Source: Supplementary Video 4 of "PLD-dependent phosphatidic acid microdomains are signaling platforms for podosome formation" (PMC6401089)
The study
The authors use inhibitors, fluorescent sensors and microscopy to ask whether phospholipase D (PLD1 and PLD2), the enzymes that make the membrane lipid phosphatidic acid, have a role in podosomes of human dendritic cells. Podosomes are small adhesive structures, each with an actin-rich core surrounded by a ring of adaptor proteins and integrins.

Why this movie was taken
It is the live-cell test of a PLD2 inhibitor on resting, adherent cells; a companion movie uses a PLD1 inhibitor. A primary human monocyte-derived dendritic cell expresses LifeAct-GFP, which labels F-actin (greyscale, brighter means more F-actin). Single panel, confocal, at 37 °C. The cell is first imaged untreated (label "NT"), then 5 µM PLD2 inhibitor (VU0364739) is added after about 6 min. One frame every 4.6 s, about 25 min in total; a clock in minutes is printed at top right. No scale bar is visible in the frames supplied.

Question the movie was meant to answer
What, if anything, happens to the cell's actin structures and outline after the inhibitor is added, and when?

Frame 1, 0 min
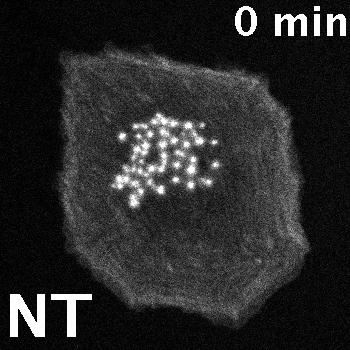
The dendritic cell is resting on its substrate through podosomes, and LifeAct-GFP picks out their F-actin cores: roughly fifty bright puncta gathered in one off-centre cluster on the ventral side. In podosomes generally, Arp2/3-driven branched actin builds each core and pushes against the substrate, while actomyosin cables link it to a ring of integrins, vinculin and talin and to neighbouring cores. The rings, and most of those cables, cannot be seen here. Individual cores usually turn over within minutes, so a stable cluster means that assembly keeps pace with disassembly.

Elsewhere the cell holds a much dimmer actin meshwork, with a modest cortical band along the margin and faint fibres running parallel to it. The well-spread, angular outline, with fairly straight edges between corners, suggests a cortex under tension between adhesive points; no large ruffle or obvious leading edge marks it as migrating.

The experiment will ask whether this balance needs PLD2, which hydrolyses phosphatidylcholine to phosphatidic acid. That lipid can recruit or activate actin regulators, including PIP5 kinase, which makes PI(4,5)P2, so losing it could plausibly slow core assembly or weaken adhesion. This untreated frame gives the starting state; the minutes before drug addition will show the cell's own baseline turnover.

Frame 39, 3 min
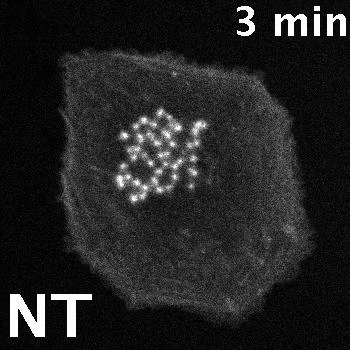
Before any drug, the dendritic cell is already remodelling its podosome cluster, losing cores from one flank while the rest rearrange. The outlying cores on the side facing the wide, core-free part of the cell dim one after another without moving away. One goes in the first half minute and the others between about 2 and 3 min, each fading within roughly a minute. Fading in place fits actin disassembly outpacing Arp2/3-driven assembly, rather than cores sliding off. Isolated cores may be less well supported by cables to neighbours, but that is a guess.

Inside the cluster, cores shift by about a core spacing and change neighbours, leaving chains and small rings around gaps, probably through local turnover and actomyosin pulling. The total falls slightly, so the balance I assumed earlier is only approximate.

The outline barely changes. The cortical band looks fainter, though bleaching or slight defocus could explain that. Any PLD2 effect must exceed this baseline loss.

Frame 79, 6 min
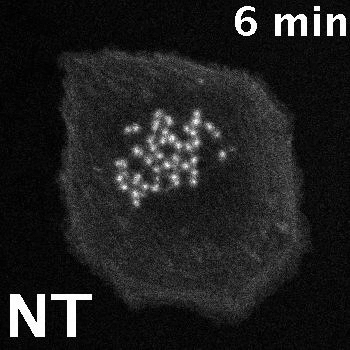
Still untreated, the dendritic cell now rebuilds podosomes on the flank where it had just lost them. Faint F-actin spots appear there at about 3.5 min, at a short distance from the cluster, and most of those that last brighten where they are over the next minute. This fits new Arp2/3-driven assembly better than migration or division of existing cores. They add a short chain and two detached cores, one fading again by 6 min. The flank loss was therefore one phase of turnover, and the other core's persistence for about two minutes weakens my guess that isolation alone destabilises cores.

The opposite side thins: cores disappear between an outlying pair and the main group, and gaps open, so the cluster loosens and spreads while its core number falls only slightly. The outline holds. Podosomes and cortex both look softer and dimmer at 6 min, so slight defocus or bleaching is likelier than selective actin loss. This restless cluster is the baseline for the inhibitor.

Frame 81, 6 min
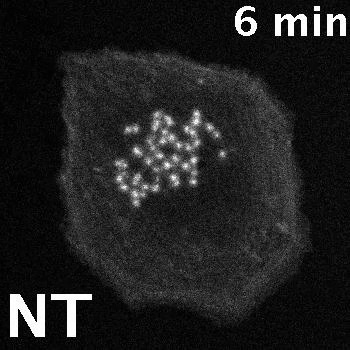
Over these roughly nine seconds the still-untreated dendritic cell holds its podosome cluster almost unchanged. Nearly every core keeps its place and its neighbours, and the outline does not move. That fits cores that live for minutes: actin may be exchanging within each one, but LifeAct-GFP cannot show that exchange while assembly and disassembly stay matched.

The clearest change completes an event already under way. The faint, detached F-actin spot beside the isolated core on the rebuilt flank sinks almost into the background, while the brighter core next to it persists. Such a short-lived spot is probably a podosome that never matured, though this label cannot show whether it ever gained an adhesive ring. A few cores inside the cluster also look weaker, but those differences are close to frame-to-frame noise.

The cell therefore ends this untreated stretch with its cluster intact, and loss of a single faint core is part of its normal turnover.

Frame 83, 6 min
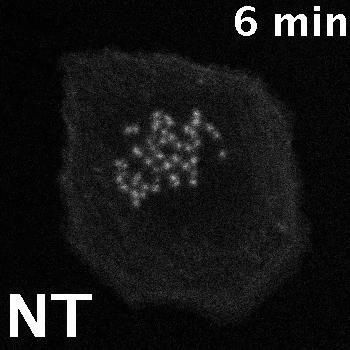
The untreated dendritic cell keeps its podosome cluster and outline unchanged over these roughly nine seconds. Every core I can follow stays in place beside the same neighbours, including the outlying pair, the short chain and the isolated core on the rebuilt flank.

The LifeAct-GFP signal roughly halves, but this is very unlikely to be F-actin loss. Cores, cortical band, diffuse meshwork and even the cell-free background darken together in two even steps, without blurring, which points to a change in illumination, gain or video editing. Real podosome disassembly in this cell removed individual cores over about a minute and left the cortex and background alone. Bleaching would not darken the empty background either.

The label still reads NT, so the dimming cannot be credited to PLD2 inhibition. Once the inhibitor is in, core number, position and contrast against the surrounding cytoplasm will be safer measures than absolute brightness.

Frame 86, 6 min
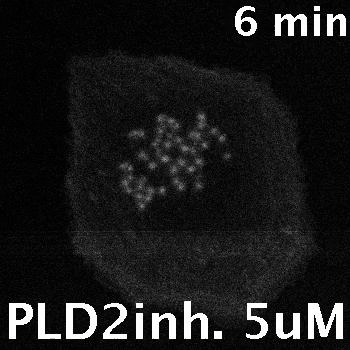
The dendritic cell enters PLD2 inhibition with its podosome cluster still standing, and shows no clear actin response as the label changes to 5 µM inhibitor. The outlying pair, short chain and isolated core all persist. One or two weak cores inside the cluster may have faded, leaving a slightly wider gap, but that is within the turnover seen before the drug.

The cores and the cell margin shift together by less than a core spacing, so the cell was probably nudged, or the stage moved, during drug addition; migration would not carry every adhesion along rigidly. The brighter cytoplasm beyond a straight boundary cutting across the cell is likewise a scan or lighting effect, not actin moving away from the podosomes.

This lack of response says little about PLD2 yet: the compound must enter the cell, and phosphatidic acid and its effectors must then decline before core assembly could suffer.

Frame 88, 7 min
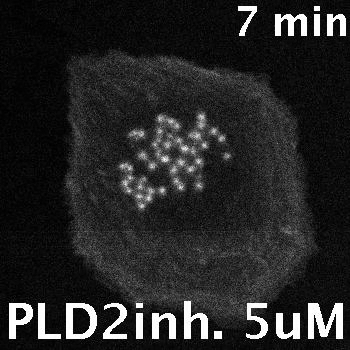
The dendritic cell holds its podosome cluster steady through these first roughly nine seconds under the PLD2 inhibitor label. Every core I can follow, including the outlying pair, the chain on the rebuilt flank and the isolated core beyond it, keeps its position and neighbours, and the cell margin stays put. No new core appears and none is clearly lost, so assembly and disassembly still look matched.

The LifeAct-GFP signal rises, but not because the cell is polymerising more actin. Cores, cortex and meshwork brighten together, reversing the dimming just before drug addition, which supports a video fade or gain change there. The cortical band and faint fibres also become visible again, so they had not been dismantled.

Podosomes therefore do not collapse at once. Since cores normally last minutes and the inhibitor may not yet have lowered phosphatidic acid, this is too early to judge whether they need PLD2.

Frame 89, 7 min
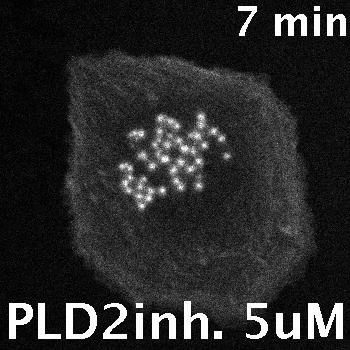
The dendritic cell still shows no podosome response to the PLD2 inhibitor. The outlying pair, the chain on the rebuilt flank, the isolated core beyond it and the small groups on the opposite side all keep their places and neighbours. No core is clearly gained or lost, and the angular margin holds, so neither adhesion nor cortical tension has visibly given way.

The cores look slightly brighter and crisper, but the surrounding meshwork and cortical band gain signal too. This is better explained by the image recovering from its earlier dimming than by extra F-actin in the cores.

In the first moments after addition, then, the existing cores are still being maintained. That argues against immediate collapse, but not against a slower effect: if PLD2-derived phosphatidic acid mainly supports new core formation, which is a guess, its loss would show only as old cores turn over without being replaced, over minutes.

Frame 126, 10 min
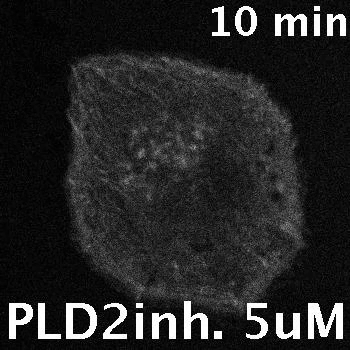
The dendritic cell now dismantles its podosome cluster, far beyond its untreated turnover. It first still builds: at about 7 min at least two new cores appear beside the outlying pair. Other cores begin fading by about 7.2 min, most of the earliest along the edge facing the core-free region, with the flank chain and then the isolated core among the early losses. From about 8 min nearly all the rest, including the new cores, dim together and mostly in place. By 9 min almost every core has lost at least half its contrast, and weak, patchy spots remain by 10 min. My guess that only new core formation would suffer now looks wrong: cores could still form briefly, while existing ones lost F-actin, so ongoing assembly within them has probably failed. Lower phosphatidic acid could reduce PI(4,5)P2 and Arp2/3 activation, but neither is measured here.

The loss is selective. The meshwork signal holds, the cortical band persists and fibres near the angular corner become clearer, arguing against bleaching or general actin depolymerisation. The cores do not broaden as they dim, arguing against defocus. Freed actin may be feeding the fibres, a guess.

The margin retracts slightly on the side away from the cluster, while small actin-excluding holes appear near the edge, possibly vesicles or vacuoles. Timing fits PLD2 inhibition, though one cell cannot exclude off-target or handling effects.

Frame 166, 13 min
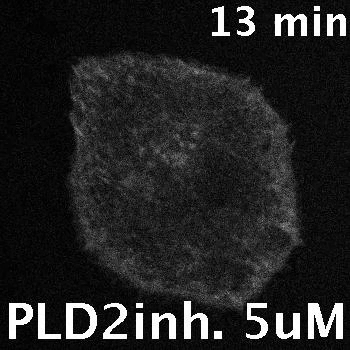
The dendritic cell goes on losing podosome actin, but more slowly than in the collapse before 10 min. On the side of the cluster nearest the closer margin, the last spots blur into a diffuse F-actin patch by about 12 min. A few weak cores persist in the remaining group, at less than half their former contrast. No new core appears, whereas this cell rebuilt its lost flank within minutes before the drug. Both maintenance and replacement therefore seem impaired, as reduced phosphatidic acid might cause, though that lipid is not reported here. Mouse macrophages without PLD2 likewise have podosomes hard to tell from the surrounding F-actin, while keeping a cortical band (PMC3557251).

The cortical band survives, so the loss remains selective. The outline draws in on several sides, the visible part of the cell now covering about 8% less area than just after drug addition, and one small corner smooths away while the main corners hold. Cortical contraction against fewer adhesions is probable, but adhesion itself is unlabelled.

The long fibres near the angular corner give way to short streaks, weakening my guess that freed actin was feeding them. Most of the actin-excluding holes fade, though one or two remain beside the cortex away from the cluster, so most were transient or left the focal plane.

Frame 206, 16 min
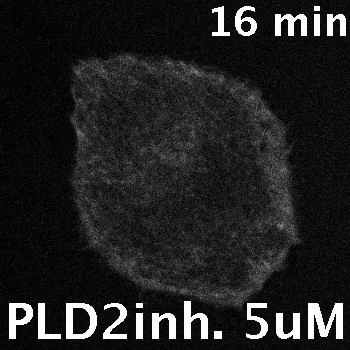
The dendritic cell loses most of its remaining podosome actin about ten minutes after the PLD2 inhibitor went in, but a few weak remnants hold on. The last cores, in what was the interior of the old cluster, stay visible until about 15 min, some flickering brighter, then weaken. By 16 min two or three are still just detectable as faint specks at the same places, at roughly a quarter to a third of the contrast of a core before the collapse, over a diffuse F-actin patch. These survivors suggest that cores differ in how long they can sustain actin assembly, or that some residual assembly continues. In mouse dendritic cells the integrin array outlasts individual actin cores and can host their return (PMC4179490), so a surviving adhesive site could explain the fixed positions; no ring is labelled here. No remnant regains full contrast and no new core appears, so renewal still seems blocked.

The cortical band persists and becomes more distinct along several edges, which argues against bleaching or general actin loss. The margin also creeps inward on the flanks and looks smoother, leaving thin spikes that are probably retraction fibres at remaining attachment points. This fits a contractile cortex pulling against weakened adhesion, yet the cell stays spread, so other contacts probably still hold it. Small actin-poor gaps remain beside the cortex away from the cluster.

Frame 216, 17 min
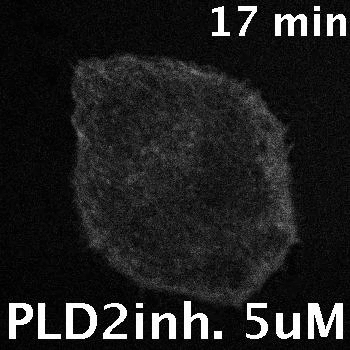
The dendritic cell stays without mature podosomes over these roughly 40 seconds, with no recovery. At the old cluster site, LifeAct-GFP shows the diffuse F-actin patch and two or three faint specks that keep the positions of the last surviving cores. They neither fade out nor brighten as the new cores did before the drug. Their fixed places make them more likely remnants, or sites of repeated weak assembly, than random flicker, though they are close to the noise in any single frame. The untreated cell could form visible cores within about a minute, so the absence of any new bright core fits suppressed core growth, although the stretch is too short to rule out slow recovery.

The cortical band remains the strongest actin structure and looks slightly softer along the edge farthest from the angular corner, no more than a small focus change could cause. Corners and outline hold, and at least one thin marginal spike persists. The inward creep has therefore nearly paused, probably because cortical tension is balanced by the remaining attachments, which this label does not show.

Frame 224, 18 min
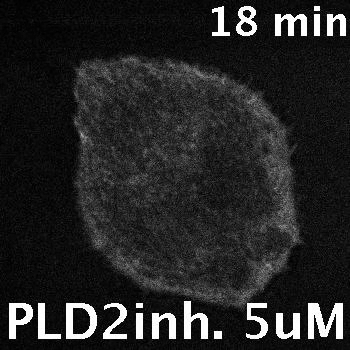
The dendritic cell remains without mature podosomes, with no sign of recovery about 11 to 12 min after the inhibitor. The old cluster site holds mottled, diffuse F-actin and the same few faint specks at the places of the last cores. These specks vanish and return with the whole image and move with the cell, so they belong to it, but none builds up into a core.

The whole cell's LifeAct-GFP signal drops almost to background and returns within about 30 seconds, but cortex, meshwork and background change together, so this is a fade or illumination change rather than actin disassembly and regrowth. The cell also shifts sideways as a unit, as it did around drug addition. A join between two recordings is likely, since the same kind of dip marks the drug addition, and may leave some elapsed time unseen.

Afterwards the cortical band and thin marginal spikes look crisper, and a rounded actin-poor pocket beside the cortex, at the corner opposite the angular one, is better outlined. It was already faintly present, so focus may explain much of this. The outline hardly changes, which suggests remaining attachments still balance cortical tension.

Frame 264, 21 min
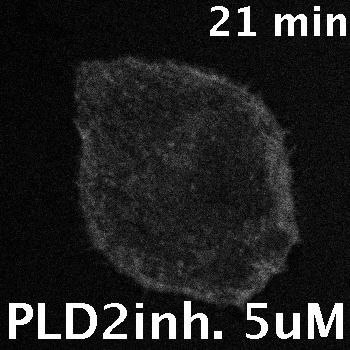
The dendritic cell stays without mature podosomes about 14 to 15 min after the inhibitor, but weak actin assembly goes on at old core sites. Two or three faint F-actin specks, in the places of the last surviving cores along the border of the diffuse patch, become clearer between about 18 and 19.5 min. At best they reach roughly half the contrast of a core before the collapse, and they weaken again by 21 min without disappearing. Because the places are unchanged, these are better read as remnants or repeated weak assembly on a lasting adhesive site than as fresh nucleation elsewhere; LifeAct-GFP cannot show whether a ring survives. A few more small spots show inside the cortex along the margin opposite the angular corner from about 19 min. These could be podosome precursors or unrelated structures such as endocytic actin patches. Growth into a full core, rather than every trace of assembly, may therefore be the step that fails.

The interior meshwork dims slightly, possibly by bleaching, while the cortical band stays clear and the rounded actin-poor pocket persists. The outline barely moves, so the remaining attachments still hold the cell spread against cortical tension.

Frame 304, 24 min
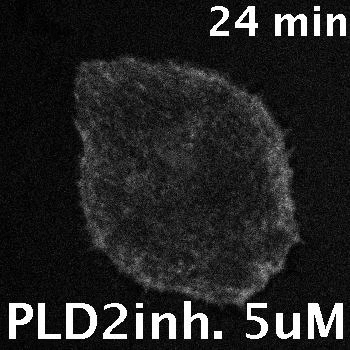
The dendritic cell still forms no mature podosomes about 17 to 18 min after the inhibitor, but weak, local actin assembly continues at old core sites. Along the border of the diffuse patch, one faint F-actin speck strengthens from about 22 min and is clearest between about 22 and 23 min; its neighbour becomes clearer as it weakens, near 23 to 24 min. Both occupy the places of the last surviving cores and have not moved. Neither exceeds about half the contrast of a core before the collapse. Such waxing and waning at fixed sites modestly supports the idea that growth or stabilisation fails rather than all assembly, though endocytic actin could look the same.

Short, roughly parallel streaks become clearer inside the angular corner from about 23 min, probably thin actin bundles under tension. Cortex and meshwork also look crisper in the last frame, so focus or gain may contribute. The outline and marginal spikes hold, so losing podosomes has not detached the cell; contacts unlabelled here presumably keep it spread.

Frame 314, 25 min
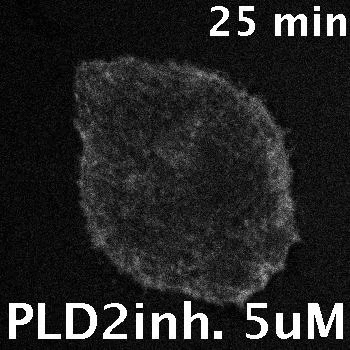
The dendritic cell ends its labelled inhibitor period still without mature podosomes, about 18 to 19 min after addition, and changes little over this last minute or so. Along the border of the old cluster site, two faint F-actin specks keep the places of the last surviving cores, and a third becomes clear beside them from about 23.5 min, near where another core had stood before the collapse. None approaches an untreated core, although this cell could brighten new cores within about a minute before the drug. That again fits a failure of growth or stabilisation, with weak actin assembly persisting at old sites, if these specks are podosomal at all.

The cortical band, corners and outline hold, so the cell stays spread, presumably through contacts not labelled here. Overall, the first cores faded within about a minute of addition, nearly all had lost at least half their contrast by about 9 min, and only faint remnants were left by 16 min, with no recovery. This is consistent with podosomes needing PLD2 activity, but one cell without a vehicle control or a phosphatidic acid readout cannot prove it.

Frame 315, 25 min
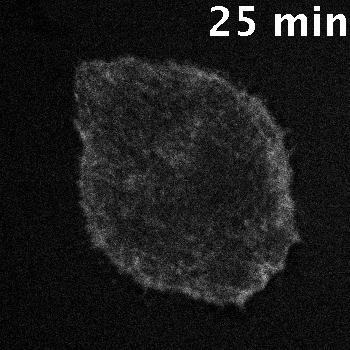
The dendritic cell does not visibly change over this last step. It is still spread and still without mature podosomes, and the faint F-actin specks and diffuse patch at the old cluster site stay where they were, with none brightening into a core. The cortical band, the angular corner and the thin marginal spikes also hold, including a short one at the corner farthest from the angular one, so remaining attachments presumably still balance cortical tension.

The inhibitor label disappears, but nothing in the cell suggests the drug was washed out; the annotation most likely just ended. Even a real washout could not be judged here, because this cell needed about a minute to build visible cores before treatment. The movie therefore shows podosome loss persisting to its end, but does not test whether that loss is reversible.

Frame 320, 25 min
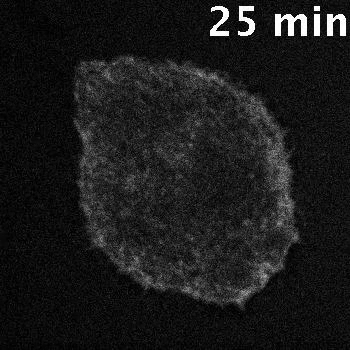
The dendritic cell remains spread and without mature podosomes over these last 20 seconds or so, and shows no recovery. The diffuse F-actin patch at the old cluster site keeps its place, and the specks along its border, at former core sites, stay weak.

A small spot in the dark, core-free region between the old cluster and the nearby cortical band shows only in the final 10 seconds or so. It is no stronger than the brief spots that come and go in this region at other times, so it cannot be counted as a new podosome precursor, and the recording ends too soon to tell whether it would grow.

The cortical band, angular corner and marginal spikes persist. The slight softening of cortex and interior together is more likely focus or signal drift than actin loss.

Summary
The dendritic cell holds its substrate partly through podosomes, whose LifeAct-GFP-labelled F-actin cores last only while assembly matches disassembly. In podosomes generally, Arp2/3 builds the core and actomyosin cables link it to an adhesive ring and to its neighbours (PMC5062568); none of these was labelled here. Untreated (0 to 6 min), the cell kept one cluster of roughly 50 cores, falling somewhat by 6 min. It lost cores on one flank by 3 min and rebuilt some there from about 3.5 min, new ones brightening within about a minute.

After PLD2 inhibitor at about 6.5 min, the cluster first held and even added at least two cores near 7 min. Other cores then began to fade by about 7.2 min, and almost all had lost at least half their contrast by 9 min, mostly in place, leaving weak spots by 10 min. A few lasted until about 15 min. From 16 min only two or three faint specks remained, at the sites of those last cores, joined late by another at a former core site. The cortical band persisted while the margin drew inward and smoothed, the visible cell area falling by about 11% by 16 min and little afterwards. Reduced phosphatidic acid probably starves cores of actin-assembly signals, but the movie measures no lipid.

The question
After the inhibitor, the cell loses its mature podosomes and does not rebuild them by 25 min, while its cortical actin survives and its outline becomes slightly smaller and rounder without detaching. Loss starts within about a minute of addition and is mostly done by 10 min; by about 16 min only faint remnants are left. The movie answers what happens to this cell clearly: compare 0 and 6 min (cores present) with 13 min (remnants), then 21 and 25 min (no mature cores). It answers only partly whether PLD2 inhibition is the cause, since there is one cell, no vehicle control, no phosphatidic acid readout and no washout. Companion movies help: with PLD1 inhibitor added at the same time, a cell's cluster contracts but keeps well over a hundred cores to 25 min, arguing against mere handling; with the same PLD2 inhibitor, another cell imaged by TIRF loses most of about a hundred podosomes, more slowly, over about 16 min. Brightness shifts near 6 and 18 min make core contrast safer than intensity; the cores did not broaden as they dimmed, so defocus is an unlikely cause.

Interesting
First, cores do not fail all at once. Most of the first to fade lie at the cluster edge, and the last remnants lie in its former interior, but across all cores distance from the edge did not clearly predict when contrast was lost. Neighbour cables or local lipid might protect some cores, a guess. Tracking core lifetime against neighbour number in many cells, with myosin inhibited or a phosphatidic acid sensor present, would test it.

Second, faint F-actin specks wax and wane for about nine minutes at the sites of the last cores without maturing. In mouse dendritic cells the integrin array outlasts cores and can host new ones (PMC4179490), so a surviving adhesive site may still start weak assembly while growth fails. Their persistence in place is fairly sure, their identity is not, because endocytic patches look similar; co-imaging WASP, vinculin and clathrin would separate them.

Third, the margin retracts and rounds while the cortical band persists and actin-poor pockets appear beside it. Macrophages lacking PLD2 also spread less, keep cortical actin and have indistinct podosomes (PMC3557251). Cortical tension may be pulling against fewer adhesions, and the pockets could be vacuoles or locally thin cortex. The retraction is fairly sure, its mechanism is not. Traction-force microscopy, a membrane dye and blebbistatin would help, with vehicle-treated cells as control.

